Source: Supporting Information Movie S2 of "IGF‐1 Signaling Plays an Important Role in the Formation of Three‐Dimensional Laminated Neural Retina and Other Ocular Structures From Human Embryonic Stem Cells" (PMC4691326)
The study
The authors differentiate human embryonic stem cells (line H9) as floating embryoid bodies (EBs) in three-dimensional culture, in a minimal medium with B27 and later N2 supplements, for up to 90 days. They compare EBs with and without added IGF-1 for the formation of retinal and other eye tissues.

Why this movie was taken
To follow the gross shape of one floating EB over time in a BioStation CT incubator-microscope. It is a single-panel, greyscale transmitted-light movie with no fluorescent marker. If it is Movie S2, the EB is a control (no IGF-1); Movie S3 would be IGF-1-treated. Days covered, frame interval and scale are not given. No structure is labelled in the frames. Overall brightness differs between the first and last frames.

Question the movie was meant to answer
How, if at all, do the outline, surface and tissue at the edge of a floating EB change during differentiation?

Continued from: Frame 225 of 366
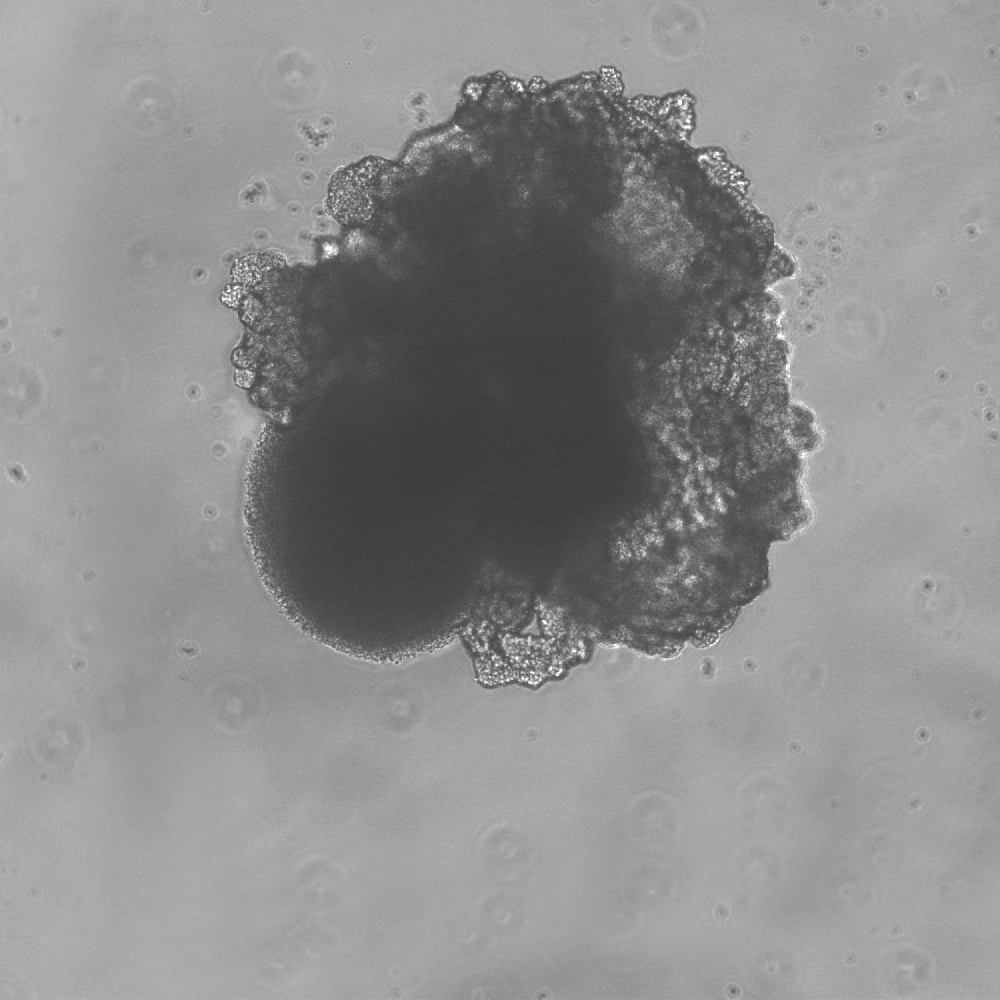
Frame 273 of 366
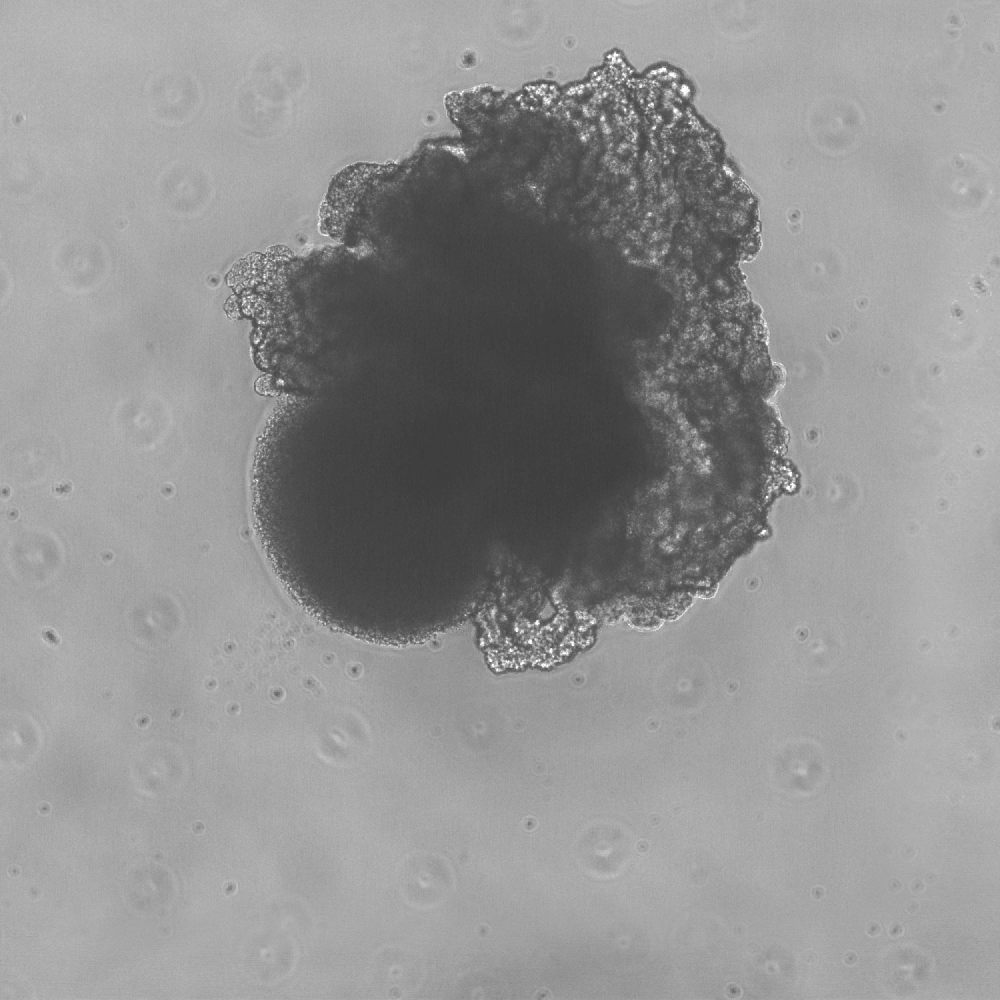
The embryoid body opens its folded tissue into a broad, thin sheet at the pole opposite the smooth lobe, yet its silhouette shrinks steadily by about 8%. The loss continues through quiet stretches as well as at disturbances, so tilting at handling cannot easily explain all of it; compaction, retraction of the sheets and cell loss are possible. The outer flank changes first: its rounded bud sinks toward the edge while small, knobbed buds appear farther along, and the bright strip inside narrows as darker tissue spreads beside it. Local rounding-up of cohesive cells or folding of the sheet could do this.

The pole opens later, mostly as the shed cloud beside the flank vanishes and the background changes. Its isolated pale patch joins a wide, cobbled, translucent area that persists. Medium exchange probably unfolded or tilted this pliable wall; thinning through cell loss is unproven. A new loose group of small bodies near the lobe fits renewed shedding or resettled debris.

The lobe keeps its size, curvature and beaded rim, so the shrinkage lies mainly in the thin sheets. The pole's return to translucency suggests a thin sheet that can fold and unfold.

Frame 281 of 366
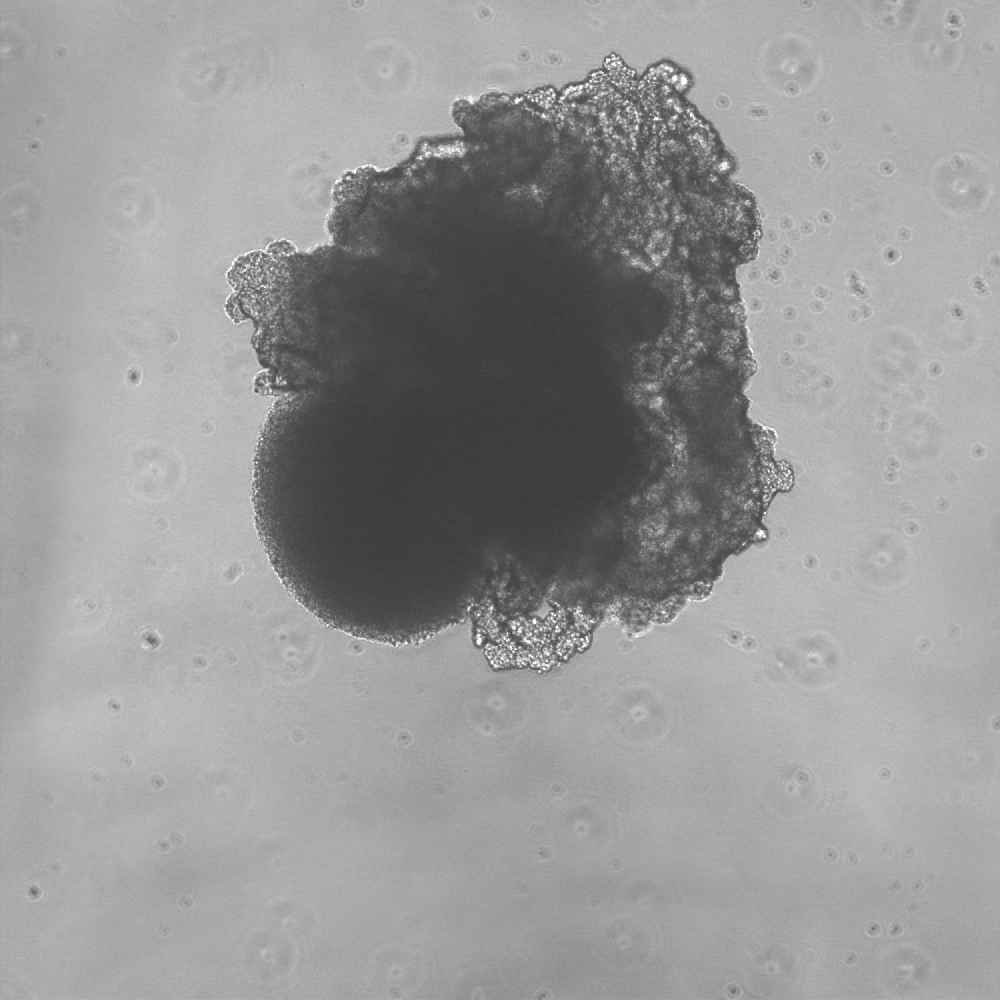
The embryoid body draws in part of its outer flank, with a silhouette loss of only about 2%, so its thin tissue is refolding rather than growing. The middle of that flank recedes slightly and loses its shallow bulges, while darker tissue just inside becomes more distinct, as expected if the sheet folded inward or overlapped itself. The knobbed bud beyond it now stands out on a narrower neck; cohesive cells may be rounding up there, but the retreating margin beside it also exposes it. The granular fringe between lobe and flank keeps its outline, and its small gap stays open.

The loose bodies near the lobe are gone and others lie scattered beyond the outer flank, and the background has changed, so medium exchange or handling probably moved them and flexed the sheet; slight tilting could explain much of the shape change. Their new position therefore does not prove fresh shedding.

The pole stays translucent and the lobe keeps its curve and beaded rim, again showing that the thin sheets deform more readily than the compact lobe.

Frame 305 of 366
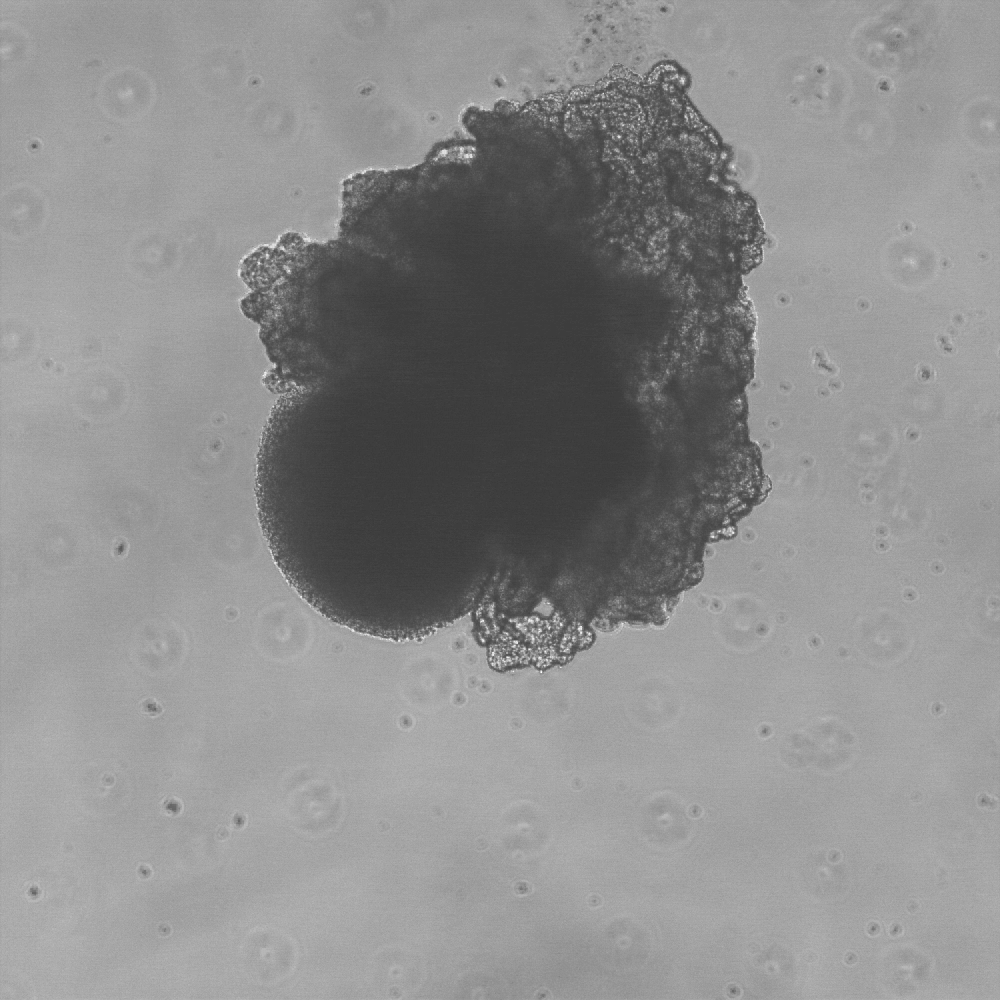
The embryoid body is drawing in its thin margin, losing about 4% of its silhouette, and is probably shedding cells from the pole opposite the lobe. A loose cloud of small bodies beside that pole's translucent sheet builds up over successive views and is densest by the end. This local build-up favours release of dying cells over one handling step, although drifting debris could also collect there.

The flap between the pole and the lobe-side cluster loses its knobbly edge early and becomes smooth and angular, consistent with its sheet being pulled taut or folding over. The outer flank changes later: its necked bud sinks into the margin and the pale strip inside it darkens, suggesting inward folding or overlap, with slight tilting a likely contributor. The cluster beside the lobe recedes a little but keeps its small bud, while the lobe holds its curve and beaded rim. The gap in the granular fringe widens slightly, as expected if neighbouring folds pulled apart.

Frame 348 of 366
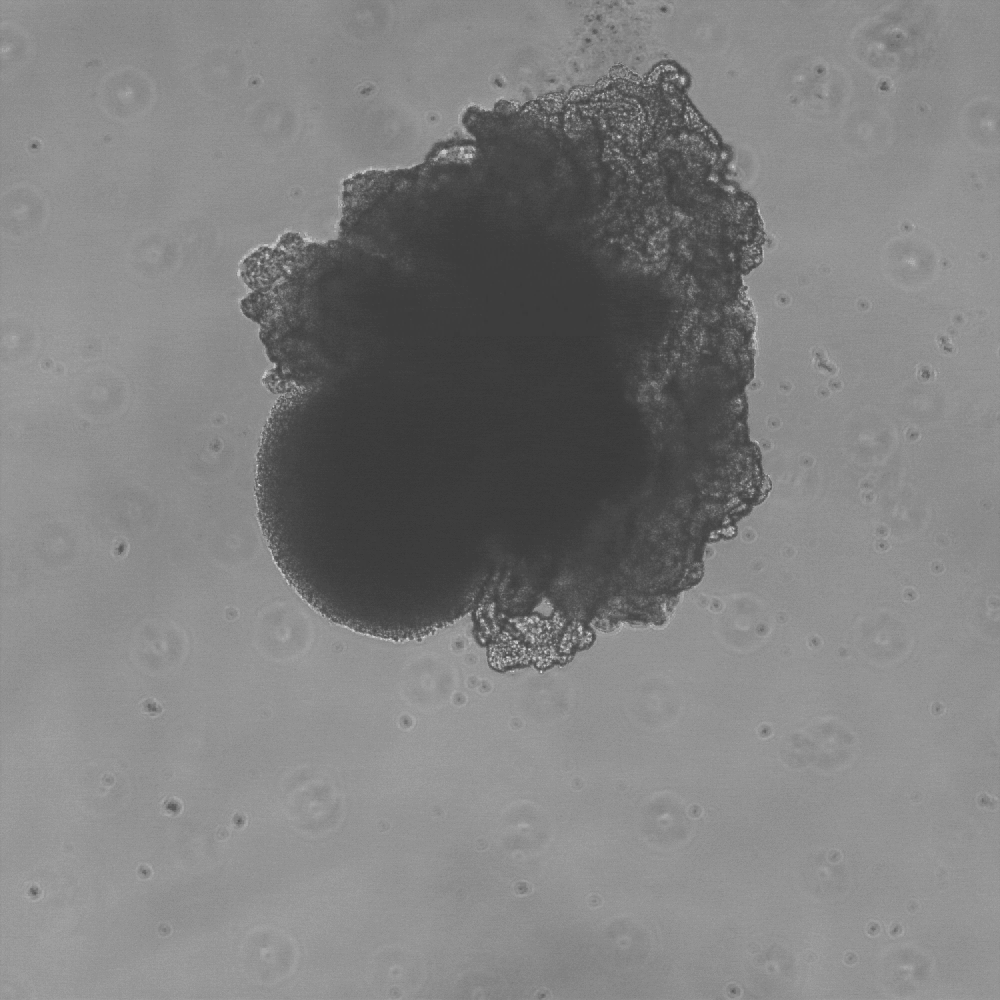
The embryoid body shows no change at all. The lobe's beaded rim, the dome, flaps, outer flank and fringe gap are exactly as they were at frame 305, and so is every loose body in the medium. The core looks slightly more extensive only because the whole image has begun to dim, so this is not thickening.

Living tissue and drifting debris would not stay this exactly in place through so long a stretch, when earlier views always differed. One recorded view is therefore being held, and it has just begun to fade. The interval cannot show that the body was undisturbed, that the sheets keep their folds, or that growth and death have stopped. The cloud beside the translucent pole neither grows nor disperses here because no new view is shown, so ongoing shedding from the pole stays untested.

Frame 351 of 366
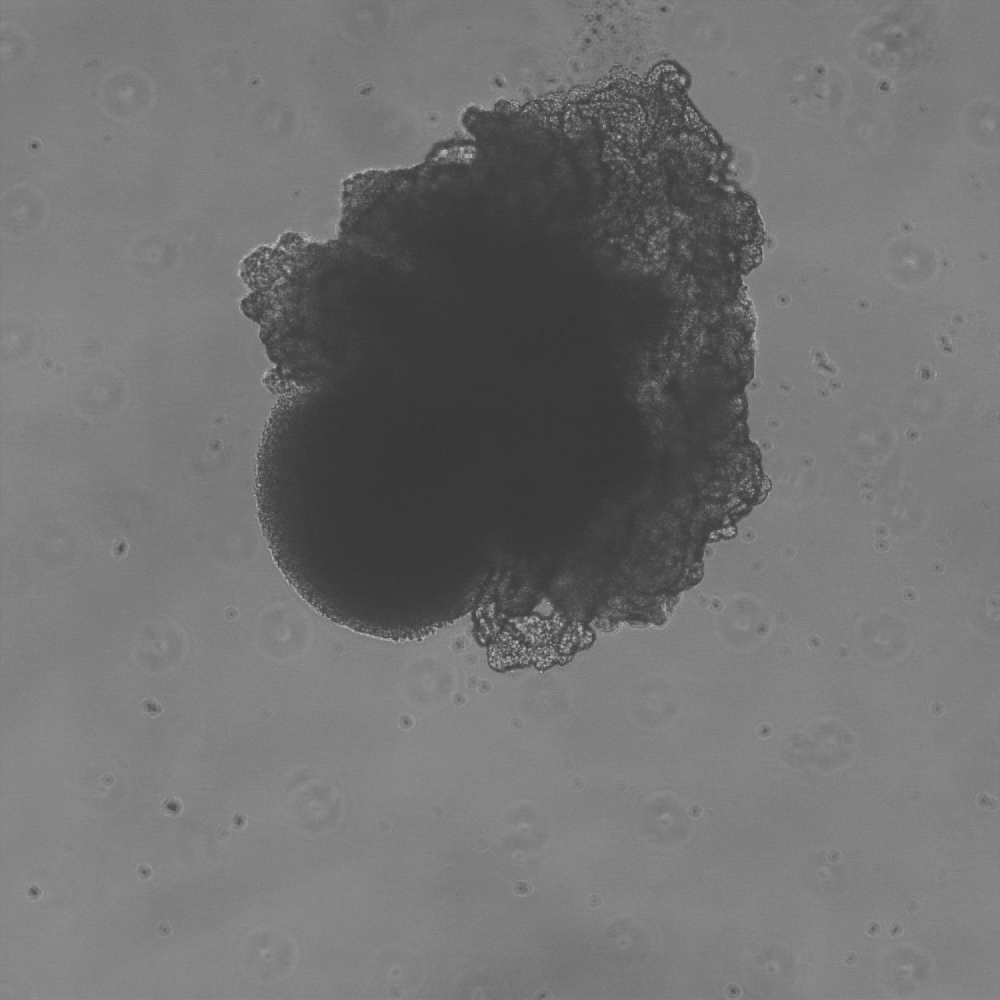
The embryoid body again shows no visible change. Its lobe, beaded rim, dome, flaps and translucent pole keep the same outline and folds, and the gap in the granular fringe stays open. The core seems to spread a little into the surrounding tissue only because the whole image dims further, so this is not thickening or cell death.

Every loose body also holds its place, including the cloud beside the pole, so this interval gives no evidence of new shedding or of debris settling. Living sheets normally show small movements of cells and edges over hours. Their complete absence fits one last view being held and faded, rather than growth, folding or cell turnover having stopped.

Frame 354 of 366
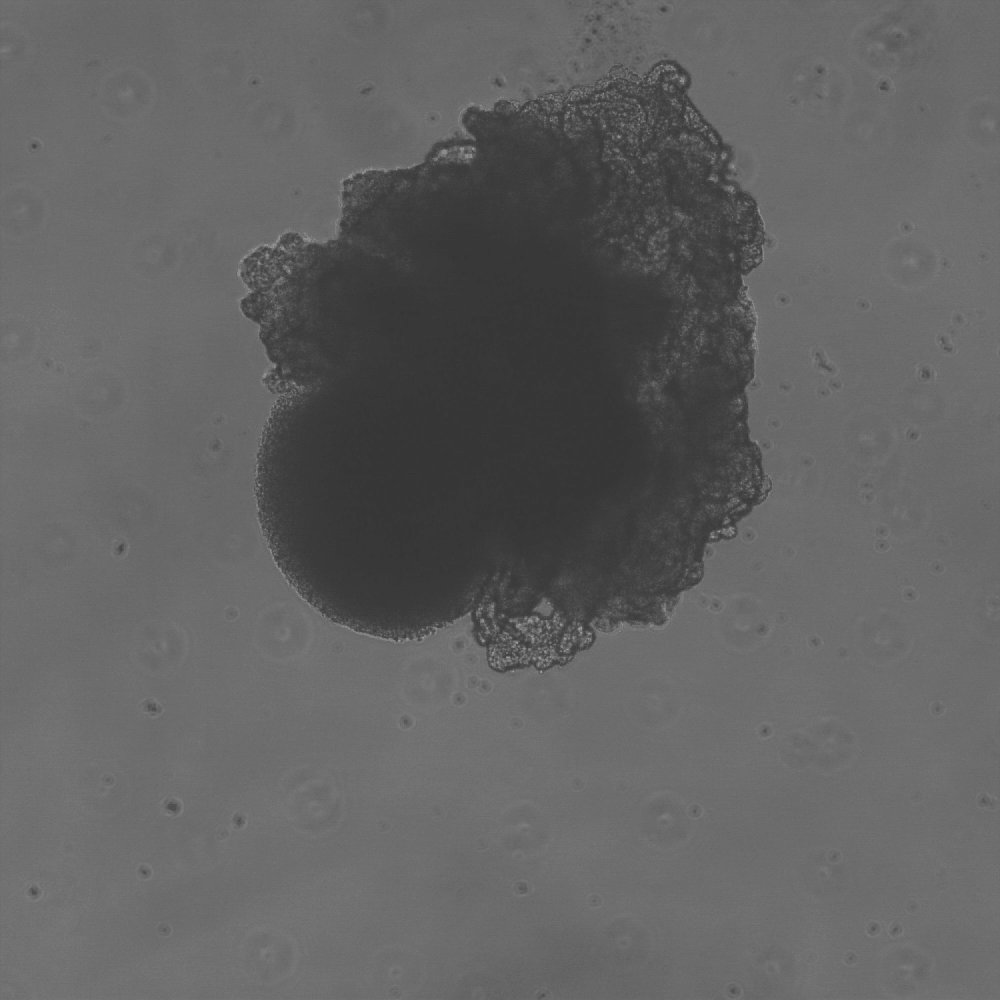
The embryoid body shows no visible change: the lobe's beaded rim, the dome, the flaps, the translucent pole and the open gap in the granular fringe all match the previous view, as does every loose body around them. The core again seems to merge further with neighbouring tissue, but the medium dims in step with it, so this is not thickening, pigmentation or cell death.

Living epithelium would be expected to show at least slight edge movement over hours. This exact match during steady dimming again fits one final view, unchanged since frame 305, being held and faded out, so the interval says nothing about proliferation, folding or shedding.

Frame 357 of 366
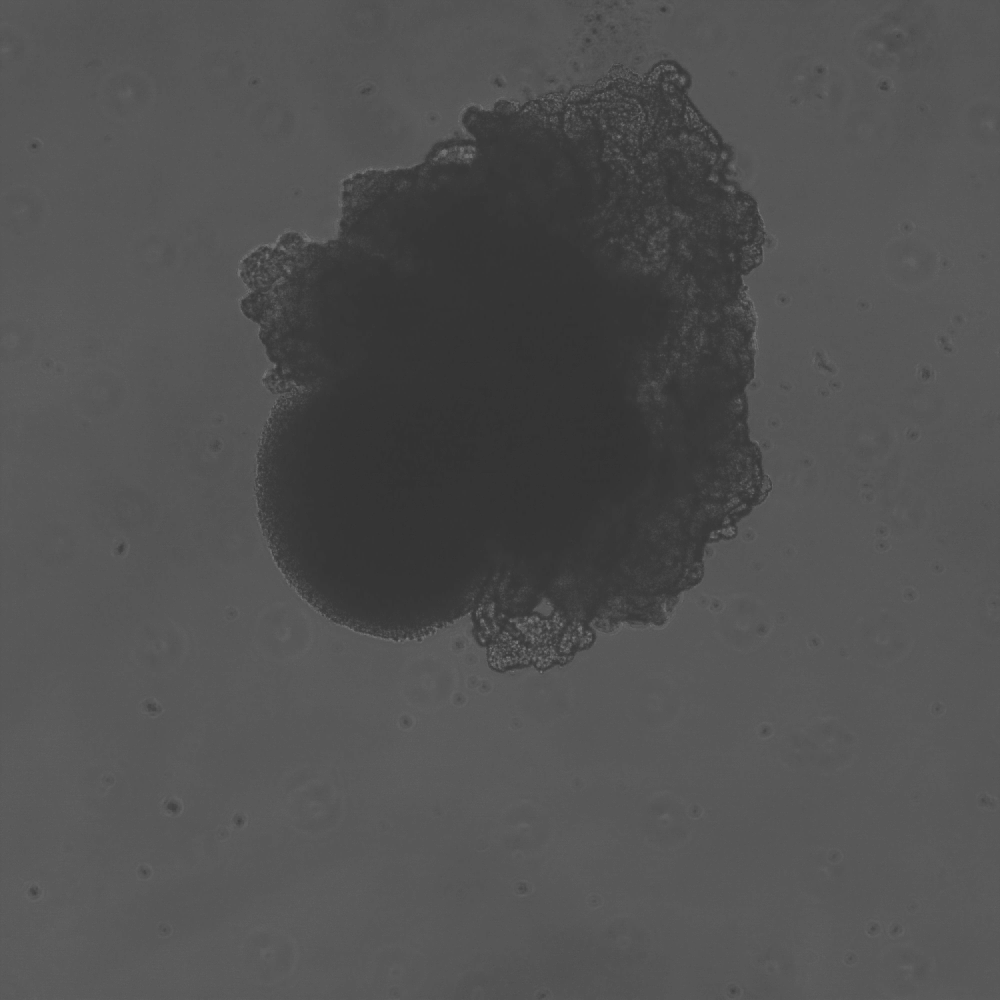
The embryoid body shows no visible change. Its lobe, beaded rim, dome, flaps, translucent pole and the gap in the granular fringe all keep the same shape, and the loose bodies around it stay exactly where they were. The dimming continues evenly through tissue and medium alike, and the boundary between core and thin sheets is now nearly lost because contrast is falling, not because tissue is thickening, pigmenting or dying.

This strengthens the reading that one last image is being faded out, so these frames carry no new information about proliferation, folding or shedding. The last real evidence about the tissue is therefore the state reached at frame 305: a compact lobe with a continuous, beaded surface layer, joined to pliable, folded sheets. Whether either is retinal cannot be told from shape alone.

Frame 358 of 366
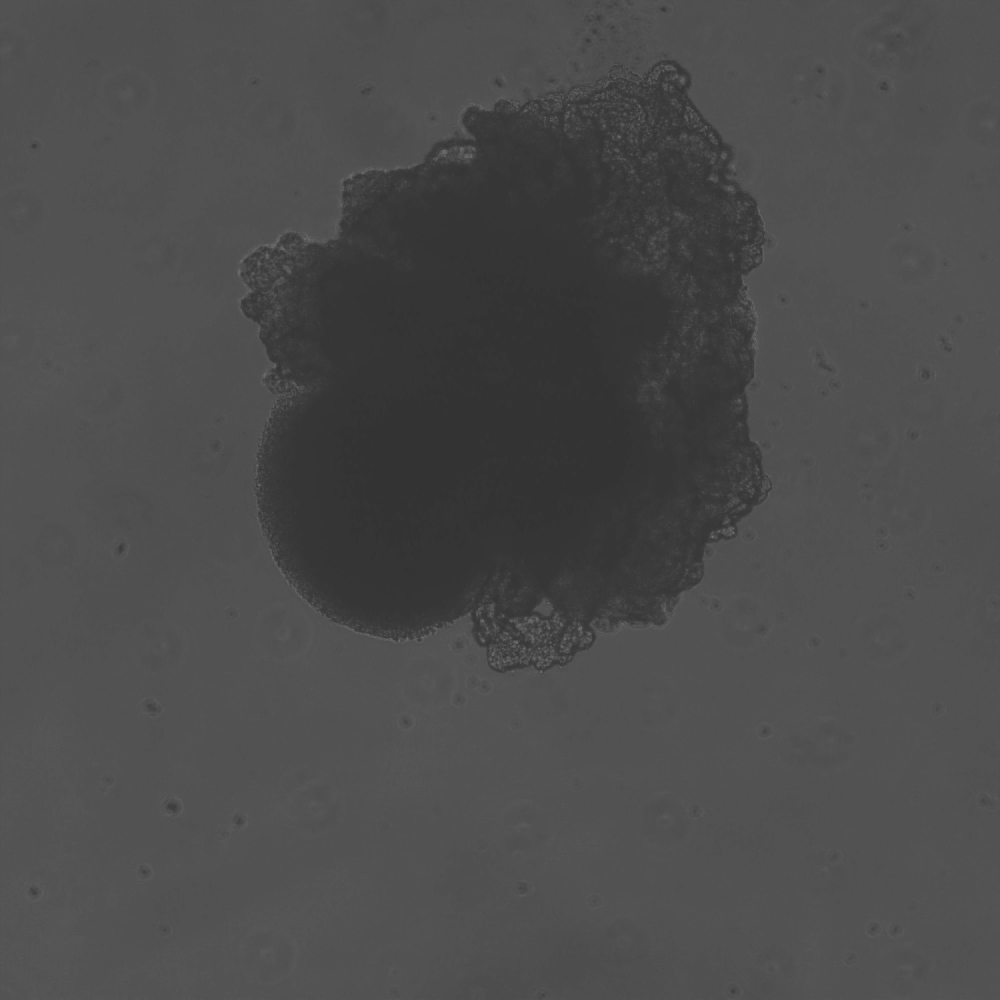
The embryoid body shows no visible change. Its lobe and beaded rim, dome, flaps, translucent pole and the gap in the granular fringe all keep the same outline, and the loose bodies around it stay in place. Some of the faintest particles in the medium are harder to make out, but they fade where they lie as the whole image dims another step, so they have not dispersed or been cleared. The core's blurred boundary with the thin sheets has the same cause and does not report thickening, pigmentation or cell death.

This fits the held, fading final image already inferred, and adds nothing about proliferation, folding or shedding. The tissue's last informative state remains the compact lobe joined to pliable, folded sheets, with the identity of both unresolved.

